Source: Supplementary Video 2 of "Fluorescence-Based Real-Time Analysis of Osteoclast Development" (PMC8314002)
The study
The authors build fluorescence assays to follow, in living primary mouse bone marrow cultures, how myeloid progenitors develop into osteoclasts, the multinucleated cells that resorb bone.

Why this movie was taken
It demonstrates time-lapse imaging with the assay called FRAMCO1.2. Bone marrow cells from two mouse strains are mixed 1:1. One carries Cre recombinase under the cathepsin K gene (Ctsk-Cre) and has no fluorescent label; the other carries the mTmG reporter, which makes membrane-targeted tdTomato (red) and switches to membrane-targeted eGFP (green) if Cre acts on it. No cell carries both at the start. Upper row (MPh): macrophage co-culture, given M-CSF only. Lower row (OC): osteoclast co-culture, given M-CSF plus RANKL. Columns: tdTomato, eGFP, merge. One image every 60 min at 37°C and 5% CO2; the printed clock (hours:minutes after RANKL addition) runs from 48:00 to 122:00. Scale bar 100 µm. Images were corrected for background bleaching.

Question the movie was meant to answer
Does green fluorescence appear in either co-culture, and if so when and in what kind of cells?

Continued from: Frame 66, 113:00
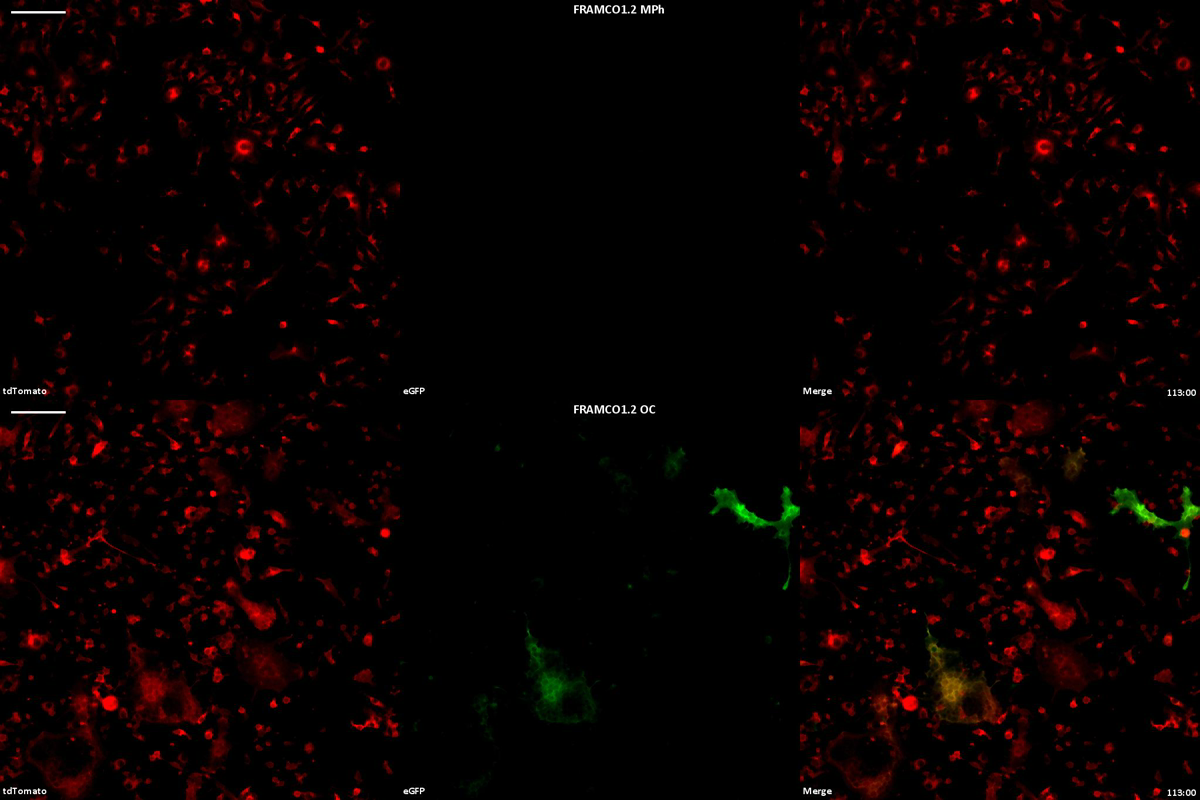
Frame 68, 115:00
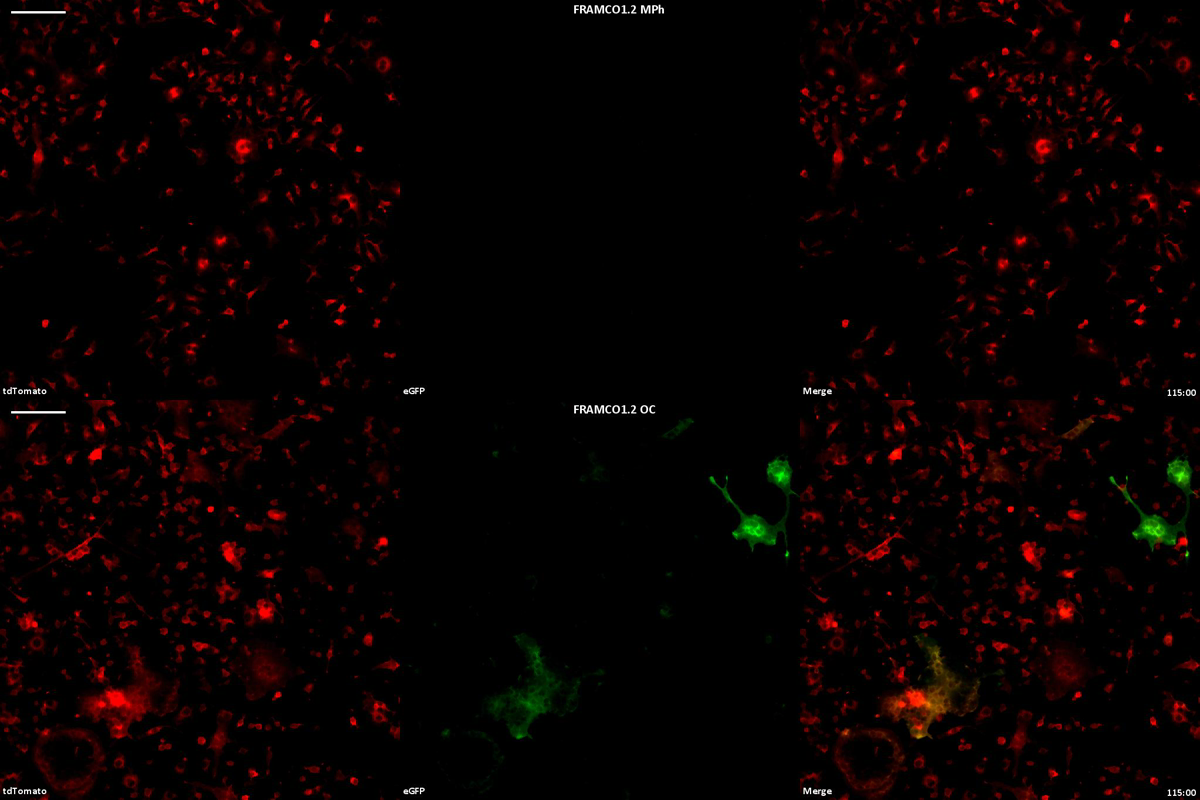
The third hybrid has probably taken on material from the ring-shaped cell. At 114 h the ring's arm, which carries faint eGFP, has narrowed to a lobe that reaches the hybrid's flank beside a compact, tdTomato-rich cell. By 115 h the ring is rounded, about 120 µm across and armless, and a tdTomato-rich patch with eGFP occupies the lobe's place as part of the hybrid. The ring gains no tdTomato, as it should if it had simply withdrawn its arm. Overlap remains possible until the labels even out, and the compact cell may also have contributed. The lobe with the dark hollow was already gone at 114 h, so it was more likely a folded or thinned sheet than a joining cell.

The second hybrid's larger half draws itself into a compact, star-shaped body and a rounded one, joined by a thin strand. This looks like incipient fission, or one cell with two lobes. Its presumed smaller half, now clearly tdTomato-rich, elongates away from the broad, dim cell.

Faint eGFP along the ring's rim is stronger relative to tdTomato than at 112 h, supporting a new hybrid. The club-shaped cell contracts, and its eGFP is now borderline rather than clearly absent. M-CSF cells remain eGFP-negative.

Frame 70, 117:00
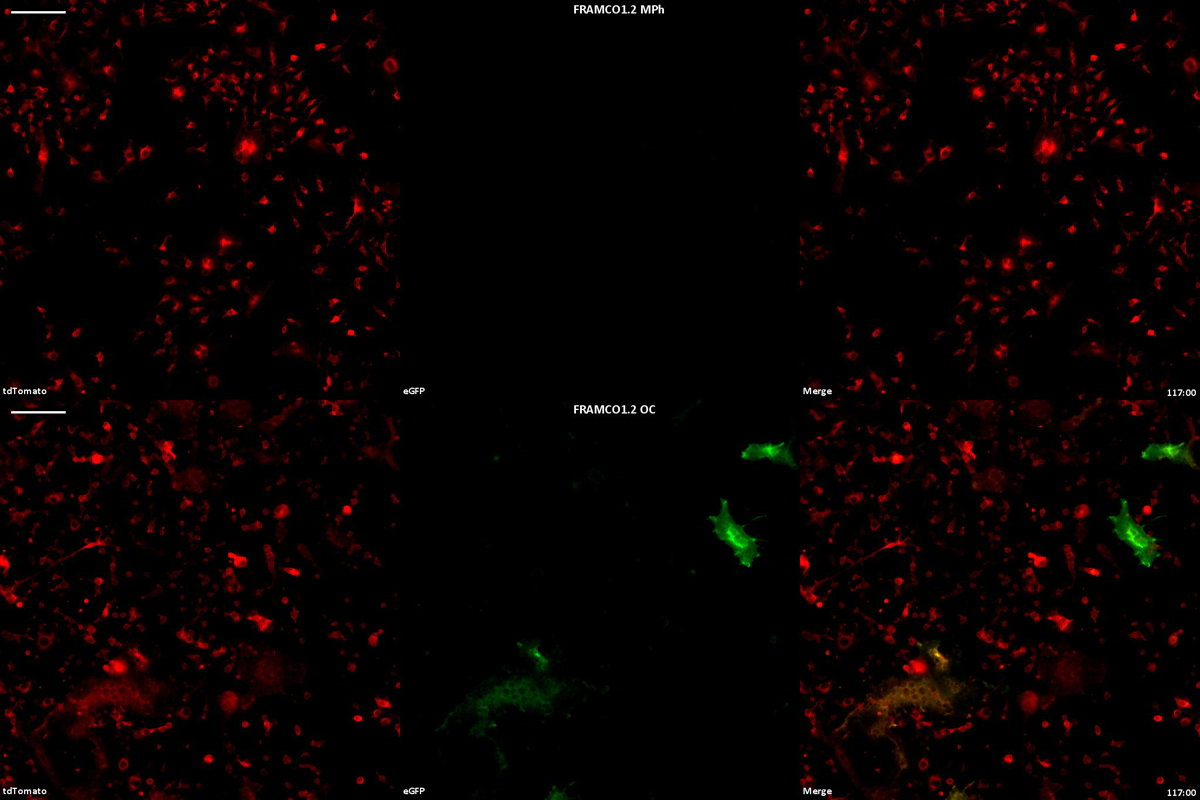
The third hybrid has probably fused with the ring-shaped cell. The ring is still separate at 116 h, with the hybrid's advancing edge against it. By 117 h the rim has opened at that contact and runs continuously into the hybrid on both sides, and eGFP has brightened along one joined side. Both cells already carried eGFP, so two switched cells would be merging; fusion between multinucleated osteoclasts is known from other work (PMC3349023). Overlap is still possible until the labels mix. The hybrid spreads into a band with a honeycomb of rounded, label-poor profiles, which supports a heavily multinucleated cell, and a bright double-labelled piece lies behind it. A compact, tdTomato-rich, eGFP-negative cell at its flank at 116 h lies apart at 117 h, so that cell did not fuse.

The second hybrid's larger half has completed the split suspected at 115 h. Its strand is gone by 116 h, and by 117 h the two bodies lie about 170 µm apart, each elongating with strong eGFP. Rounded, label-poor profiles in both are probably nuclei, suggesting that each body kept some, although vacuoles could look similar.

Another double-labelled cell appears at the field's lower edge. M-CSF cells remain eGFP-negative.

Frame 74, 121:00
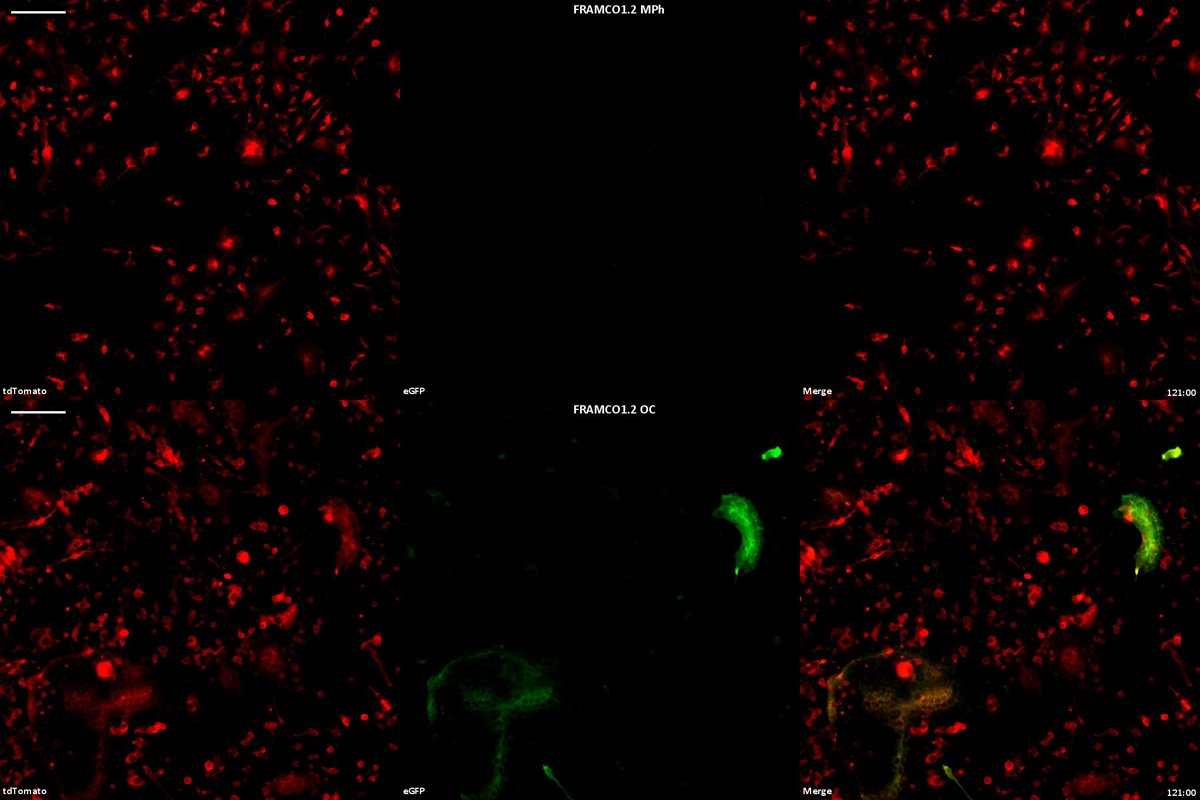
One of the second hybrid's two bodies has probably fused with a broad tdTomato cell, the clearest such case so far. At 119 h the hybrid is thin, nearly free of tdTomato and lies against a dim, eGFP-negative cell. By 120 h a single broad body carries both labels and more than three times the tdTomato, and at 121 h they share one crescent about 150 µm long. A residual tdTomato-rich patch suggests incomplete mixing, or an overlapping cell. Its sibling touches a tdTomato-rich process at the field's edge at 117 h and is much richer in tdTomato at 118 h, perhaps a second fusion or overlap. It then contracts to about 35 µm with only half its eGFP left in view, and at 119 h a separate piece lies at the edge. Splitting, crawling out or dying are all possible.

The third hybrid's merger with the ring-shaped cell is holding. By 118 h strong eGFP runs down both sides of the former rim, as expected if membranes mix, and these strands become the hybrid's outer margin and long tail. It draws its bright double-labelled piece back in, spreads to about 240 µm with a thin arching margin, and keeps a central honeycomb of probable nuclei, at first in two nests. The compact tdTomato cell beside it stays distinct and without clear eGFP of its own.

M-CSF cells remain eGFP-negative.

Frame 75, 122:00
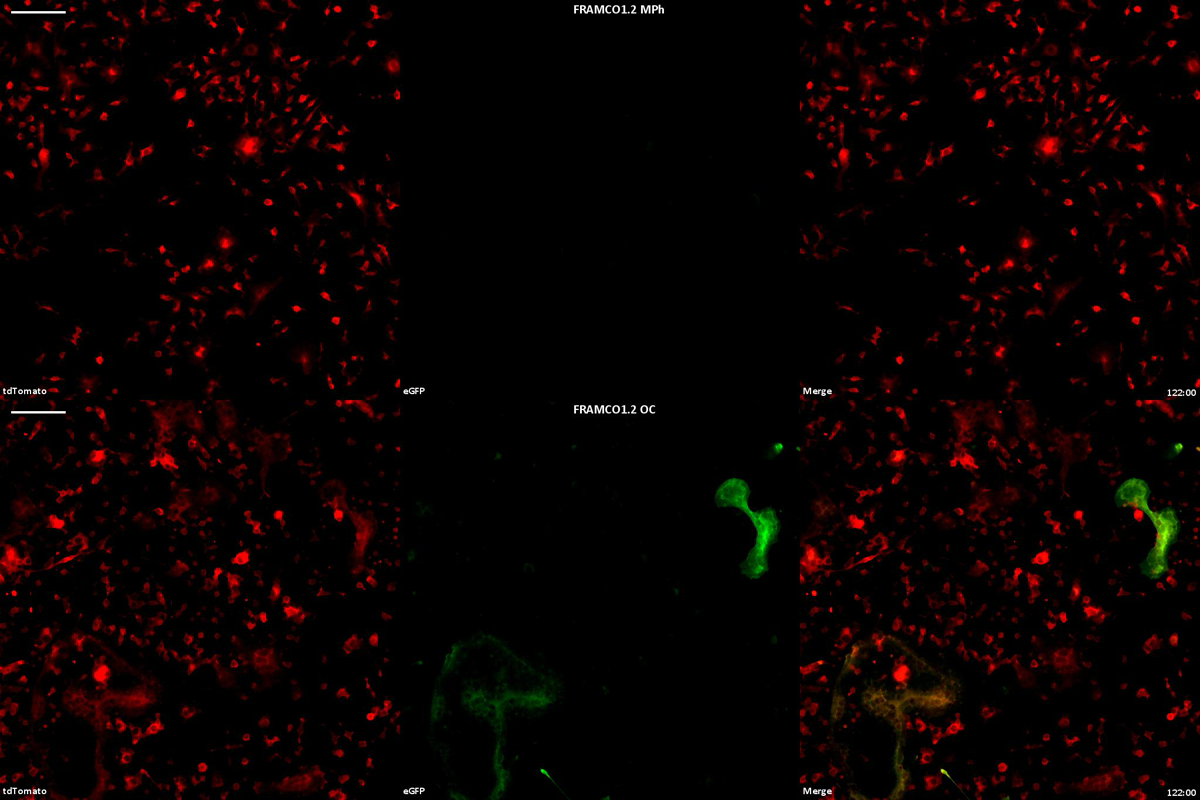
The hybrid born of the second hybrid's latest fusion is being pulled into two lobes. Its crescent becomes an hourglass, with an eGFP-rich, tdTomato-poor upper lobe necked to a body carrying both labels. Strong eGFP throughout still supports a shared cytoplasm, but the uneven tdTomato means incomplete mixing, perhaps before another fission. A compact tdTomato cell now sits beside the neck, so the tdTomato-rich patch I noted at 121 h was probably an overlapping cell.

The contracted sibling dwindles to a small bright knob with a second spot at the field's edge; it may be crawling out or fragmenting.

The third hybrid keeps its honeycomb centre while its thin margin arches out farther, consistent with a spread, multinucleated osteoclast. The enclosed tdTomato cell remains distinct.

At the end, M-CSF cells still show no clear eGFP. With RANKL, it appeared from about 60 h, chiefly in large, broad cells, as expected if fusion plus Ctsk expression drives the switch.

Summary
Myeloid progenitors given M-CSF plus RANKL can fuse into osteoclasts and activate cathepsin K. Here a Ctsk-Cre cell must share Cre with an mTmG cell, whose recombined nuclei then make membrane eGFP. At 48 h the labelled cells were mostly small and neither culture showed eGFP. Broad, dim tdTomato cells became more common with RANKL by 58–68 h. The first clear eGFP emerged around 60–61 h in one such cell, which broke up and was lost by 70 h; a second hybrid was clear by 71 h and a third switched around 81–82 h. From about 90 h, hybrids crawled, stretched tethers, split and probably fused again. The second probably took in a small tdTomato cell at 96–97 h and split from 98 h; its larger half split again by 116 h, and one product probably fused with a tdTomato cell by 120 h. The third probably gained a broad partner around 109 h and a giant, ring-shaped, weakly eGFP-positive cell around 117 h, becoming a roughly 240 µm sheet with a honeycomb of probable nuclei. With M-CSF alone, cells multiplied or moved into view, enlarged and mostly stayed small.

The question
Clear eGFP appears only in the osteoclast co-culture, from about 60–61 h, and remains at 122 h. It occurs chiefly in large, broad, motile cells, several with rounded, label-poor profiles that are probably nuclei, and not in most small precursors. The macrophage co-culture shows no clear eGFP in any frame, even after its labelled cells became much denser. A second co-culture movie agrees: large cells turn strongly eGFP-positive with RANKL, while M-CSF cells show at most rare, faint specks. In the companion movie of cells carrying both Cre and reporter, RANKL-treated cells only about 20 µm across already show eGFP at 48 h. Cathepsin K-driven Cre therefore does not need a large cell, and the restriction to broad cells here fits a need to share cytoplasm. The answer is clear for whether and when in these fields, but only partial for cell type: nuclei and cathepsin K are not labelled, one field per condition cannot give frequencies, and transfer without fusion is not excluded.

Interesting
First, hybrids divide into separate motile bodies, as at 98–104 h and 115–117 h, and then fuse again. Splitting and refusion are known in cultured osteoclasts (PMC3349023), and recycling through smaller daughter cells occurs in vivo (PMC7938889). I am fairly confident of the separation, and of the 119–120 h fusion because tdTomato more than tripled there, less so of nuclear inheritance; nuclear and cytosolic labels imaged every few minutes would test it.

Second, a faint eGFP signal need not mean recombination. At 105–106 h a dim cell gained eGFP just as a piece torn from a hybrid beside it disappeared, and its signal later weakened. Conversely, many broad cells never clearly switch, and touching a hybrid often passes on nothing. I am moderately sure of the transfer. Genotyping single nuclei, and labelling the Ctsk-Cre strain, would separate received membrane from a true switch.

Third, the second hybrid became strongly eGFP-positive and nearly tdTomato-free until it met new tdTomato partners, whereas the third kept both labels. They may differ in the fraction of recombined nuclei, in age, or in how recently they fused. I am fairly sure of the difference; following the tdTomato content of each cell through every fusion would test the last idea.

